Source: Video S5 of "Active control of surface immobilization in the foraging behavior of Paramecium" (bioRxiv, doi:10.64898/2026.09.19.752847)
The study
The authors track Paramecium tetraurelia (homozygous strain 51), a freshwater ciliate that feeds on bacteria, for hours in small drops, and ask when, why and how cells swim or stay still on surfaces.

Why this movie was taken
It compares two groups of cells from the same early logarithmic culture tube (high bacterial density), filmed simultaneously for two hours. One group is in its original bacterized medium (Klebsiella pneumoniae; n = 24 in the matching figure), the other in the same medium passed through a 0.22 µm filter to remove bacteria (n = 38). The two large circles are the outlines of the drops; the text does not say which medium is left or right. There is no fluorescent marker: low-magnification (0.5x) transmitted-light view, acquired at 20 Hz. The tracking method also saves background images averaged over 10-30 s, in which moving cells fade; this movie may be made of such images, but that is not stated. No clock or scale bar is visible in the first and last frames.

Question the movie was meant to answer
Does the behaviour of the cells over time depend on whether bacteria are present in the medium?

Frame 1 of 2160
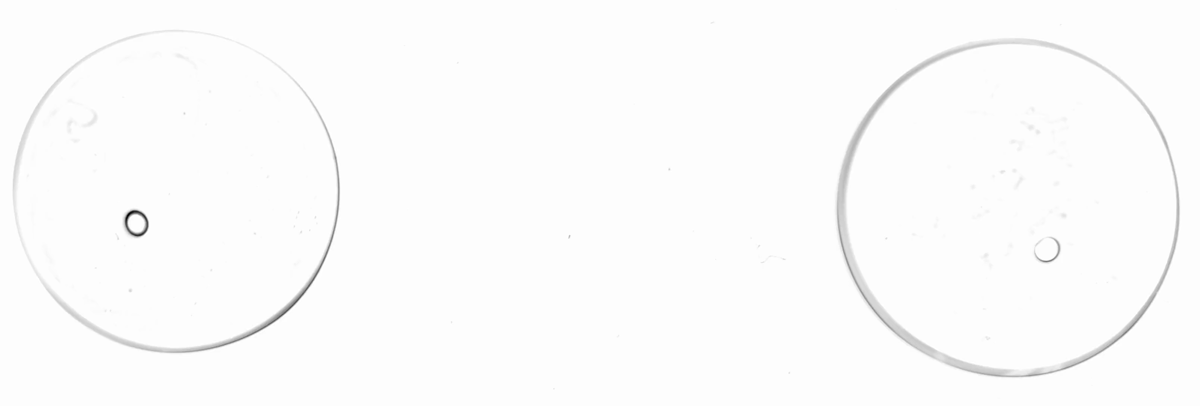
Each drop holds a small population of Paramecium tetraurelia, single cells roughly 0.1 mm long that swim by beating thousands of cilia. Calcium entry through channels in the ciliary membrane reverses the beat, so a cell that meets an obstacle backs up and turns. Oral cilia sweep bacteria into the mouth, where they are packed into food vacuoles. Other work shows that paramecia can also settle against a surface: the cilia touching it become nearly still while the oral cilia keep drawing a feeding current.

The experiment asks whether bacteria influence that choice between swimming and staying. Sister cells from one well-fed culture share the same medium, but one group has had its bacteria filtered out. Filtration should leave most dissolved chemicals in place, so a lasting difference would point to the bacteria, or to something they continuously consume or release, such as oxygen or carbon dioxide.

At the start, neither drop shows a dense, obvious population of settled cells. Small faint marks are scattered in both, more of them clustered in one, but one frame cannot separate cells from debris. If this is a time-averaged image, swimming cells would be blurred away, so most cells are probably still swimming. The conspicuous rings are probably air bubbles, far too large to be cells.

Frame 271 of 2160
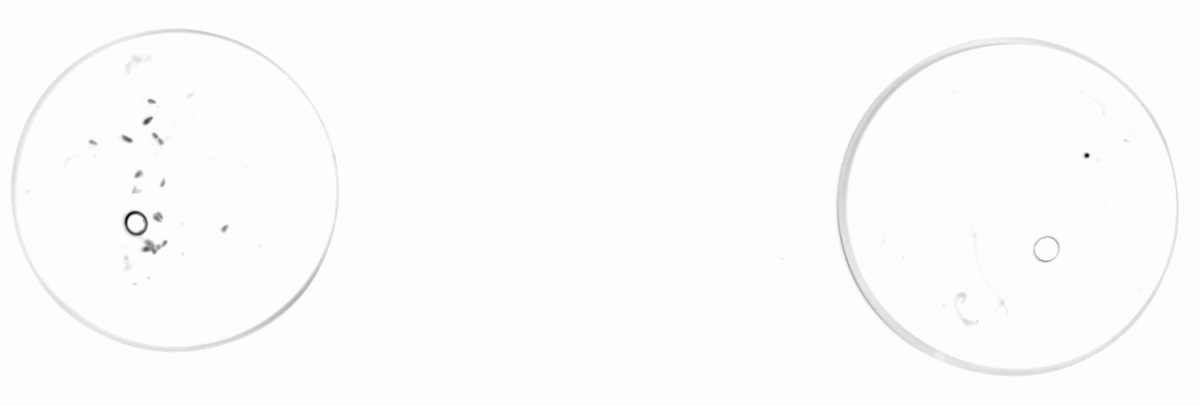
Cells in one drop are switching from swimming to staying, while those in the other keep swimming. In the first drop a single distinct cell appears, then a few, and by the current frame a dozen or more show as dark, cell-sized bodies. If the images are time-averaged, only cells that barely move would look this sharp; the faint curved trails would be slow swimmers.

Some of the first cells to stop are probably dividing. That first distinct body is long with a narrowing waist, and another begins as a compact dot, then lengthens and becomes waisted in place, as in transverse division. Cells from an early log-phase culture should be dividing, about every 6 h when well fed (PMC8208649).

Settling is not permanent. Cells first stopped at scattered sites, then most came to lie in a loose band and a tight clump beside the probable bubble, perhaps drawn by neighbours, food clumps, or a local oxygen or CO2 gradient.

The other drop shows only one or two stopped cells at a time, each for a minute or two, changing between a compact dot and an elongated body, so probably tipping upright and lying down.

The settling drop is probably the bacterized one, where staying would let cells feed without spending effort on swimming, but the frames do not identify the medium.

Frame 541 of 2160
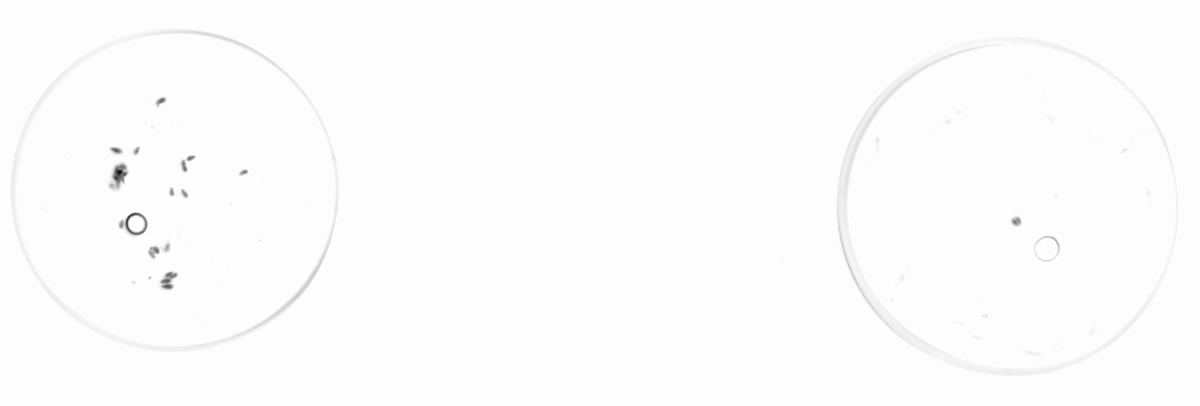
Cells keep joining the settled population, which has nearly doubled since the last view: the dark area made by stationary bodies is about 1.8 times larger. The newcomers mostly swell the clumps, so the number of separate bodies hardly changes. The area now equals roughly 25-30 single cells; if this is the 24-cell drop, almost none are still swimming, and trails there have become scarce. Individuals still leave and settle again, while a pair and a lone cell toward the drop's centre keep nearly the same place between views.

Their grouping changes too. The clump below the probable bubble persisted at one site, then thinned as a small group gathered beyond it. Meanwhile a few cells on the other side grew into a tight clump that has lasted to now. Since these newer groups lie away from the bubble, it is probably not the main attractor. Bacterial flocs could hold cells at one site; in other work, paramecia are drawn to weak acid and can aggregate in CO2 from their own respiration (PMC9946239), so neighbours might reinforce a group.

The other drop gains no settled population. At most a few compact bodies appear at once, some holding a place for two or three minutes, and the faint traces fit cells that keep swimming. This sustained contrast argues against mere recovery from handling, though it does not identify the medium.

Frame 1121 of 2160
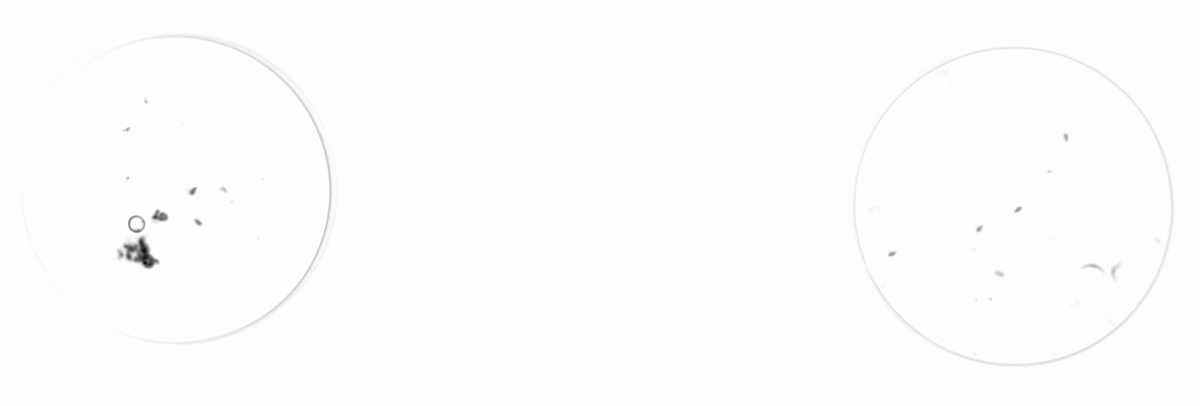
The settled cells in the first drop have gathered from several small groups into one dominant aggregate. For a while they still stayed in separate clumps and as scattered singles. Now most lie packed beside the probable bubble, with a small group and a few lone cells nearby. Overlap prevents a count, and the total dark area has stayed about level, so this shows redistribution rather than clearly more settling. Cells probably left the weaker sites and stopped where neighbours, bacterial flocs or locally CO2-acidified water held them. The bubble's proximity reopens a role for a gas gradient, but the aggregate's offset position does not establish one.

In the other drop, some cells probably stop because they are dividing. Near the rim, a body of two end-to-end lobes barely moved for about three minutes; then one lobe left and the other stayed, half as dark and less than half as long as the whole. This is best read as late transverse division, with one daughter swimming off, though a parting touching pair is not excluded. Most of the other compact bodies now present match that small size, so they are probably recent daughters; two have held their places for about three minutes. They remain spread apart, unlike the aggregate, while curved traces show others swimming. Stopping to divide, or just after, needs no bacteria at the site.

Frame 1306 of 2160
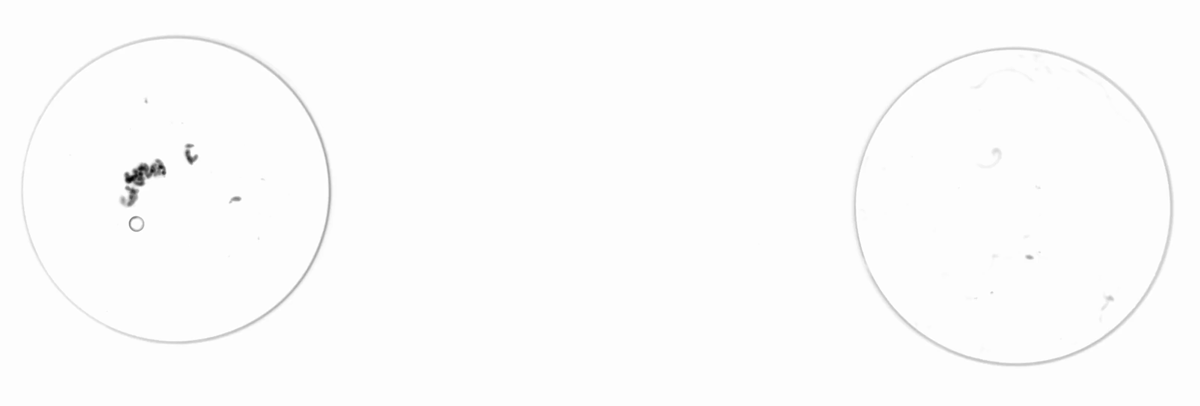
The aggregate in the first drop travels as a unit. Early in this interval it crossed the face of the probable bubble, staying a continuous mass as it absorbed the small group beside it. It moved about five body lengths in two to three minutes and came to rest on the bubble's other side. It has stayed nearby since, changing from a compact cluster to a bent chain while a few cells settle at its flank.

This mobility weakens the idea of food or a gas gradient fixed at one spot. Cohesion during the move favours a loose bacterial floc carried or pushed by the cells' ciliary currents; a patch of water acidified by their own CO2 that moves with them is also possible. Local depletion of food or oxygen could have prompted the move.

In the other drop, the small compact cells stayed up to about five minutes before leaving. A second two-lobed body held together for several minutes, shifting once, then lost one lobe and left a single small cell, again as expected when daughters separate. After that almost no cell is stationary at any moment, so these stops were not a lasting shift toward staying.

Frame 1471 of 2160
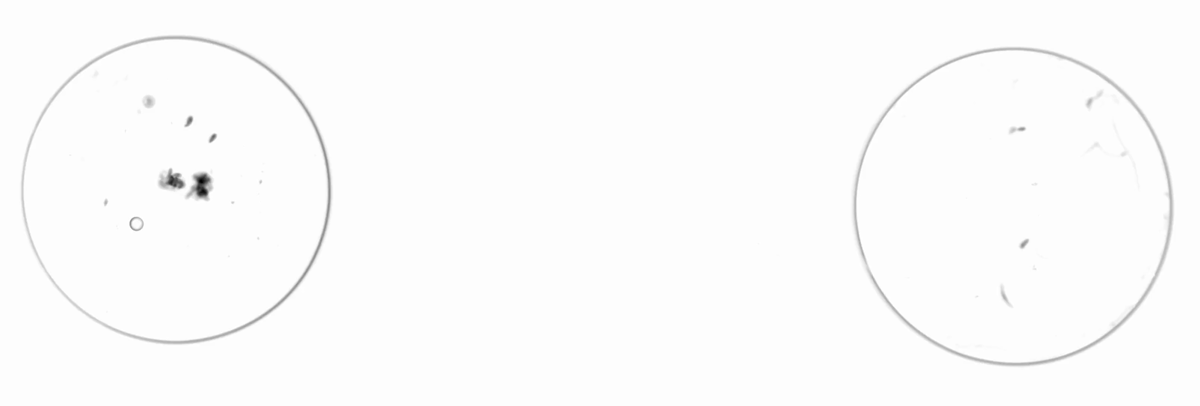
The first drop's cells hold together as a restless cluster. The bent chain contracted into one compact mass, and the nearby small group vanished as a separate group, probably by merging. The mass then changed shape and wandered back and forth, drifting overall toward the drop's centre, and now lies as two adjoining clumps. Just before this split its members blurred together, so they were probably shifting within the mass. Such cohesion while wandering fits a loose bacterial floc pushed by the cells' own ciliary currents, or a CO2-acidified patch they continually remake. A floc could also tear.

Lone cells give a clue to what holds them. One stayed beside a tiny fixed particle for most of the interval, changing orientation, then left the particle behind. A faint disc around another fixed particle suggests a cell circling it. Contact or attached bacteria may therefore promote stopping.

The other drop's cells still mostly swim. A few stop at scattered places, one as a compact dot for about two minutes, and no aggregate forms.

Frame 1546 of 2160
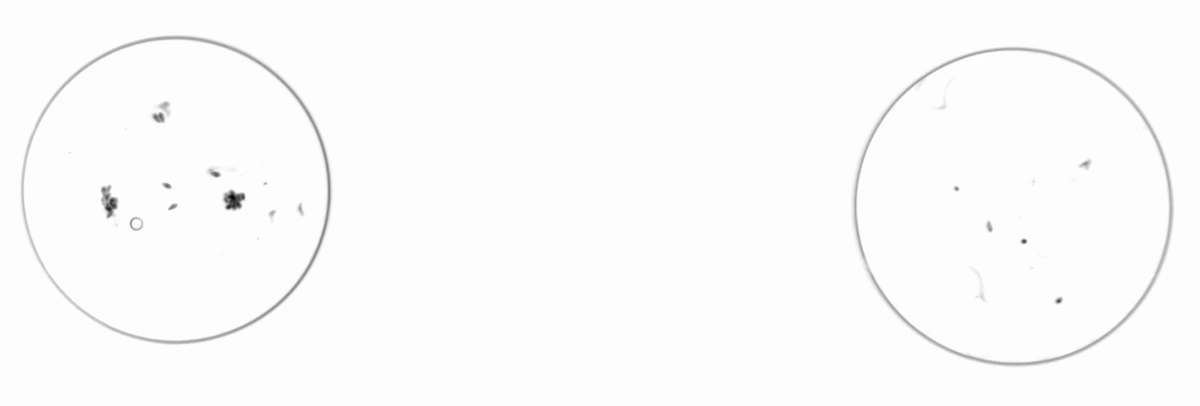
The settled cells in the first drop have divided into two lasting groups. The adjoining clumps moved apart quickly, one to the far side of the probable bubble and the other across the drop's center, then each stayed near its new site while its members kept rearranging. Each clump travelled as a unit, which fits a torn bacterial floc carried or pushed by the cells' ciliary currents. A CO2-acidified patch remade by each group remains possible, but one shared patch is now less likely.

Smaller gatherings form too. Where two faint discs suggested cells circling, about four cells came to lie side by side, though fewer are sharp now. Two lone cells rest between the clumps.

In the other drop, four or so separate cells hold nearly the same places for most of the interval, some as compact dots, perhaps upright or turning on the spot. Individuals there can thus stay for three or four minutes, but they remain few and do not aggregate.

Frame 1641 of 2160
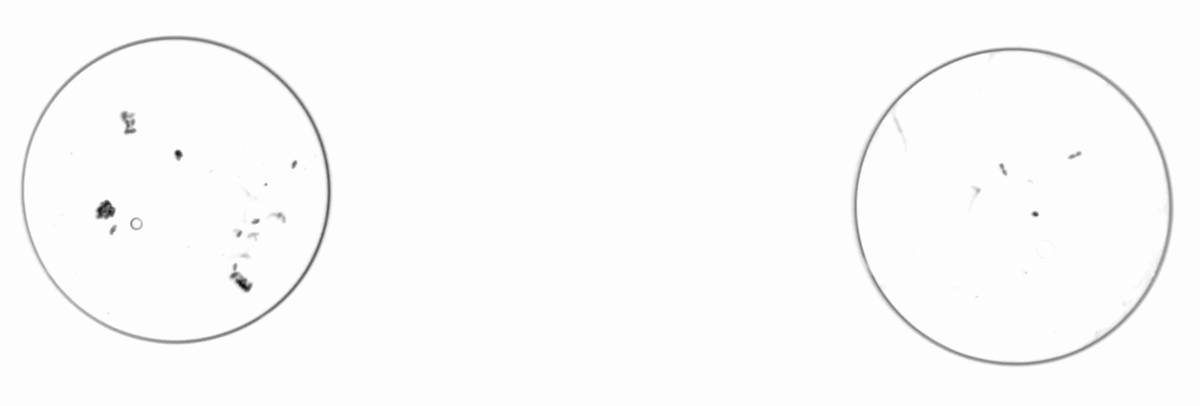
The first drop's settled cells now form three groups, and one shows that the attraction travels with the group. The larger clump stayed near its site for most of the interval, reshaping, then moved quickly toward the drop's edge. It blurred on the way and is now a compact band, with several single cells strung out behind it and none at the old site. This fits a bacterial floc propelled by unbalanced ciliary currents, with cells slipping off as it moves. No floc is visible, though, and cells following a shifting chemical patch could look similar.

The clump beside the probable bubble loosened to a few distinct cells, then tightened into a rosette, so membership probably turns over. The gathering of about four cells has also persisted, shifting and rearranging.

In the other drop, one compact cell held its place for about half the interval. Two separate bodies now look two-part. One of them has stayed near one place for the second half of the interval, pivoting, lengthening slightly and showing a waist, so it is probably a cell in transverse division. Cells there still form no aggregate.

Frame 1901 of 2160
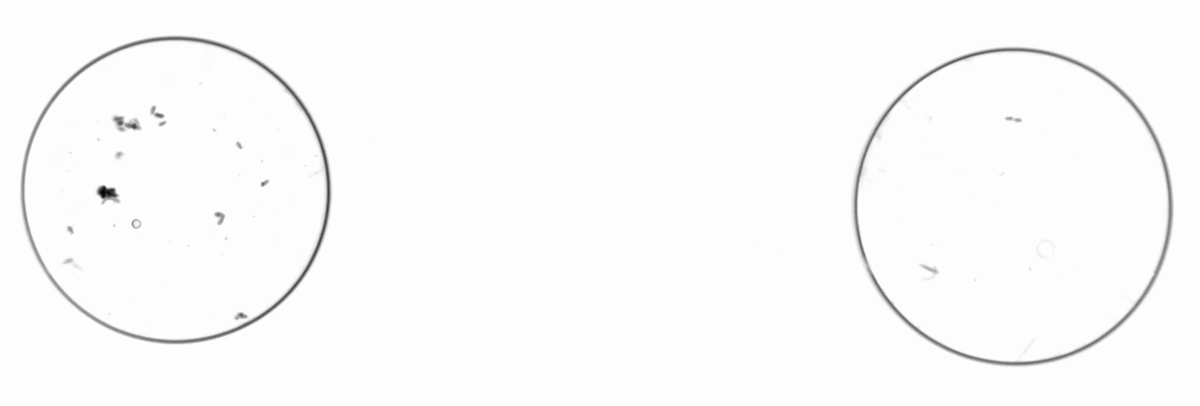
The first drop's cells are redistributing from an aggregate into single stops, so membership in a group is reversible. The group that reached the drop's edge lost most of its cells early, leaving only a few that shifted along the rim. About ten lone cells or pairs then settled across the drop's middle. Probably its floc broke up or was eaten down, or too few cells remained to sustain a CO2-acidified patch.

The clump beside the bubble stayed near one site, continually reshaping, so groups do not always travel. The gathering of about four cells briefly blurred into a disc, suggesting circling or rotation, then sharpened and gained neighbours. The bubble shrinks, supporting a gas bubble that is dissolving, yet the nearby clump persists.

In the other drop, several of the stopped cells are probably dividing. One waisted body, in place for about eight minutes since it appeared, lengthened by roughly a third before moving off still joined. At least two other end-to-end bodies gave way to two separate small cells, in one case each just under half as dark as the joined body. This fits daughters separating after transverse division far better than one cell recorded twice. Bodies of this kind recur among up to five or more compact stops, but almost none remain now.

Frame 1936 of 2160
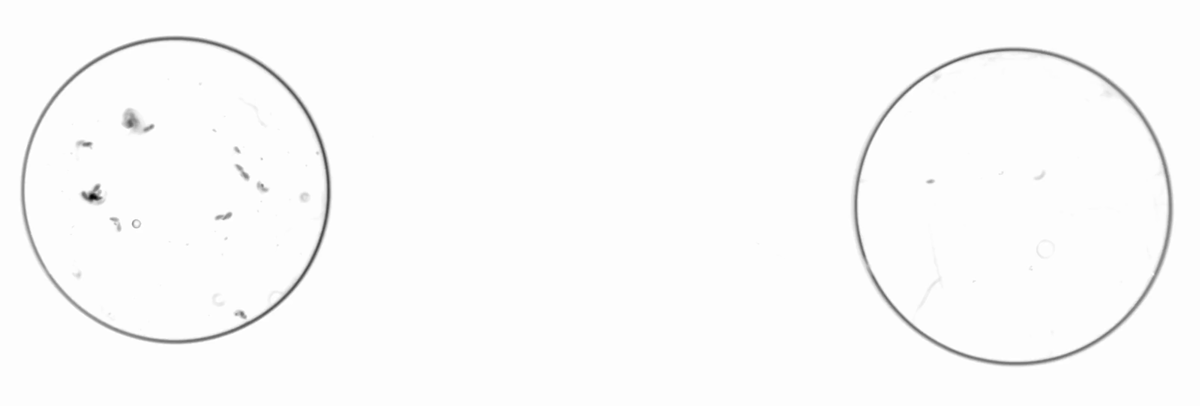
The first drop's settled cells are exchanging between groups and single stops, with no overall return to swimming. The clump beside the bubble keeps its site while its edge turns over: it opened into a rosette, briefly extended a chain of cells, then lost the chain and now looks smaller. Pairs now rest in the gap between the groups and beside the bubble, probably some of the cells it shed.

The gathering of about four cells tightens the other way. Its members lay in a row, then packed with neighbours into one dense mass that now blurs into a swirl, suggesting cells circling or a floc turning under their ciliary currents. The lone stops also last: one cell across the middle barely moves, and a two-part body pivots in place. That body is about twice as long and dark as a single cell, so it is two touching cells or one late in division. Lasting solitary stops suggest that neighbours are not required to stay.

In the other drop, the two-part bodies vanished early. One cell then held nearly one place for half the interval, while faint trails show others swimming.

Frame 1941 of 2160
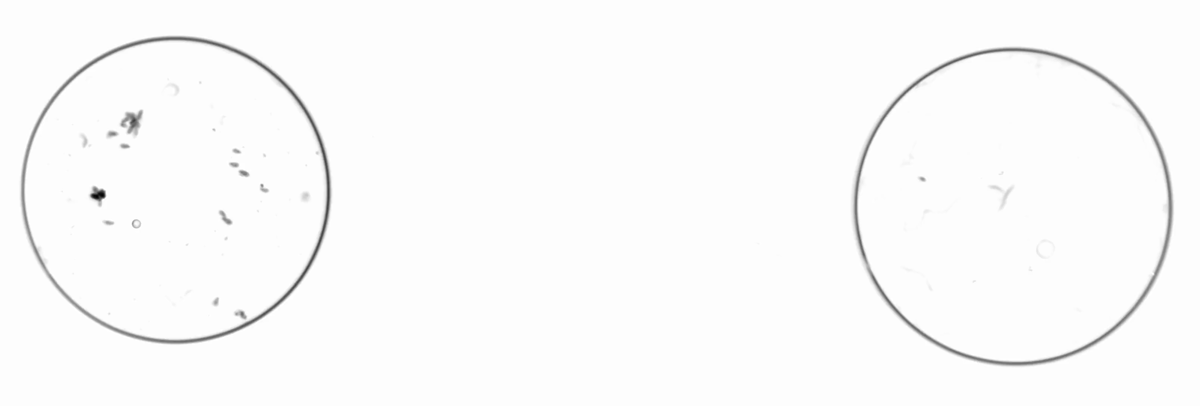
The first drop's cells are slowing and rearranging in place, showing that circling and staying are neighbouring states. The blurred swirl above the clump has sharpened into a rosette of elongated cells, with two more resting beside it. Its members therefore kept close together while they moved, then nearly stopped. Cells in the pair resting in the gap may have supplied the two newcomers, but their paths are not resolved. Near the rim, a faint disc gave way to one compact cell, probably a circling cell that stopped.

The clump beside the bubble drew its projecting cells inward or lost some of them, and now looks denser. Across the middle, one two-part body has become two separate bodies, each at least as dark as a single cell, while the other pivots still joined. Such bodies are therefore two cells, either neighbours that touched or daughters at the end of division; the frames do not tell which.

In the other drop, one compact cell shifts slightly; a faint branched trace suggests another turning or backing up. No group forms.

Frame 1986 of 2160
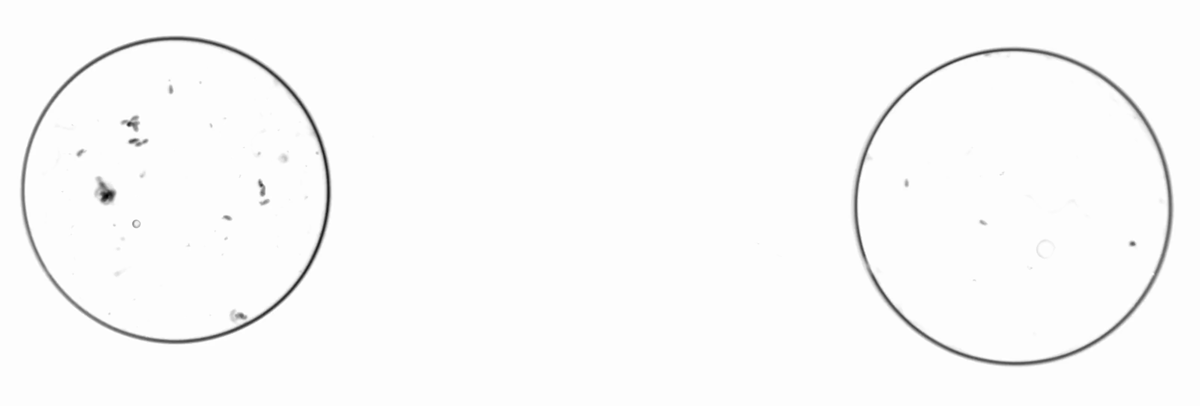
The first drop's cells keep trading partners while most stay settled. The rosette above the bubble's neighbour clump stretched into a chain, contracted, then split into a smaller rosette and a row of about three cells. Single cells between the two groups drew together as a pair beside the lower clump. That clump blurred into a round mass, probably by turning, and now has a projection where the pair had been, so they probably joined it.

Across the middle, the pivoting two-part body spun into a disc about as wide as the body is long, then became a T shape and finally one cell. This favours two touching cells that parted, though their paths are unresolved. Meanwhile, others stopped beside the long-settled lone cell, now a short chain of about three: a new gathering probably seeded by that cell or by food there.

In the other drop, three separate cells hold or nearly hold their sites for much of the interval, without attracting company.

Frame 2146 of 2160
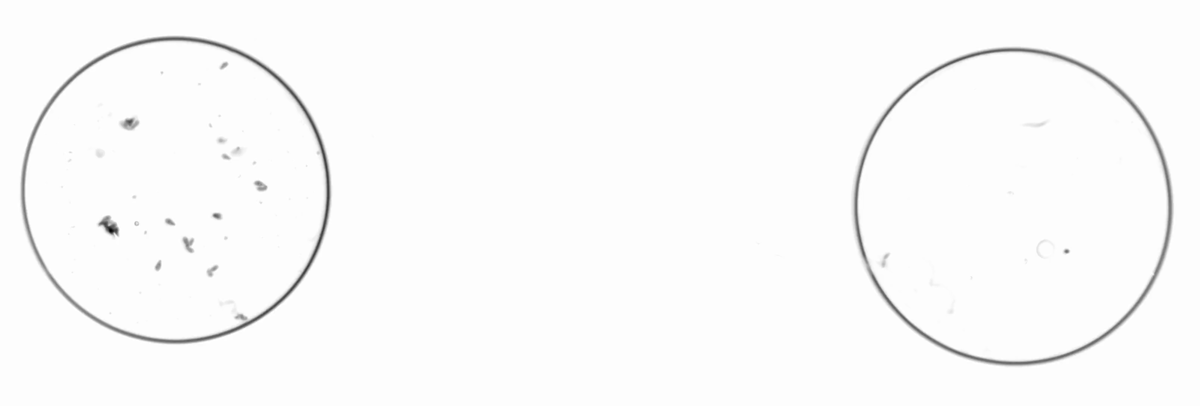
The first drop's cells stay settled to near the end of the recording, with two lasting groups alongside a spreading set of single and paired stops. The split rosette and row rejoined into one mass early on. That mass kept its site while reshaping, and now looks looser and smaller. The clump beside the shrinking bubble shifted along it, loosening and tightening, so whatever holds its cells is still sustained locally. The recent chain across the middle did not last: its cells rearranged into pairs and scattered, while new singles and pairs stopped farther toward the rim, where a small group never left.

Two bodies briefly lay end to end, as in late transverse division, but their separation cannot be followed; the side-by-side pairs are more probably neighbours in contact.

In the other drop, the three stops I noted soon ended. Usually only one or two compact cells appear at a time, among swimming trails. Toward the end one two-part body stays near the rim for about two minutes, with the length and darkness of the bodies that earlier separated into daughters, so it is probably dividing. This lasting contrast fits bacteria promoting staying, if the settling drop is the bacterized one.

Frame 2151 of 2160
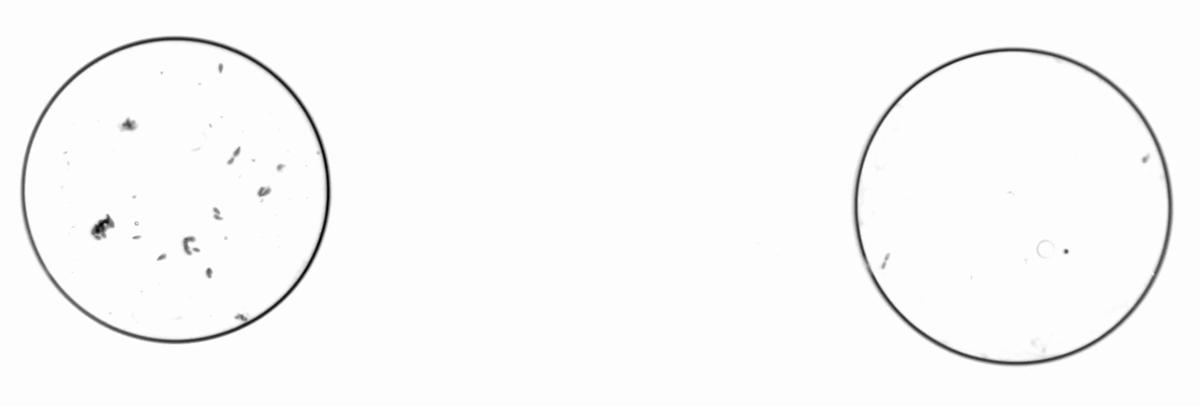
The first drop's settled cells keep moving over very short distances, so the small groups change form while the overall pattern of staying holds. A lone cell disappeared from beside the small cluster across the middle just as that cluster grew into an arc with an extra cell, so it probably joined. The upper group blurred into a round mass and sharpened again in place, another turn that leaves it intact. The clump by the bubble reshaped and shifted slightly away.

Two neighbours lying at an angle, with a third nearby turning within a disc, became an end-to-end pair. Contact alone can therefore mimic late division, which weakens that reading of the earlier pair. Elsewhere a V-shaped body became a single one, fitting one pivoting cell averaged twice or a pair that parted.

In the other drop, the two-part body, probably a dividing cell, holds its place near the rim. The dark dot by the faint ring also stays; it arrived there only within the last minute or so, so it is a cell, probably upright or turning on the spot, rather than debris. Another cell probably slowed and paused at the edge. No group forms.

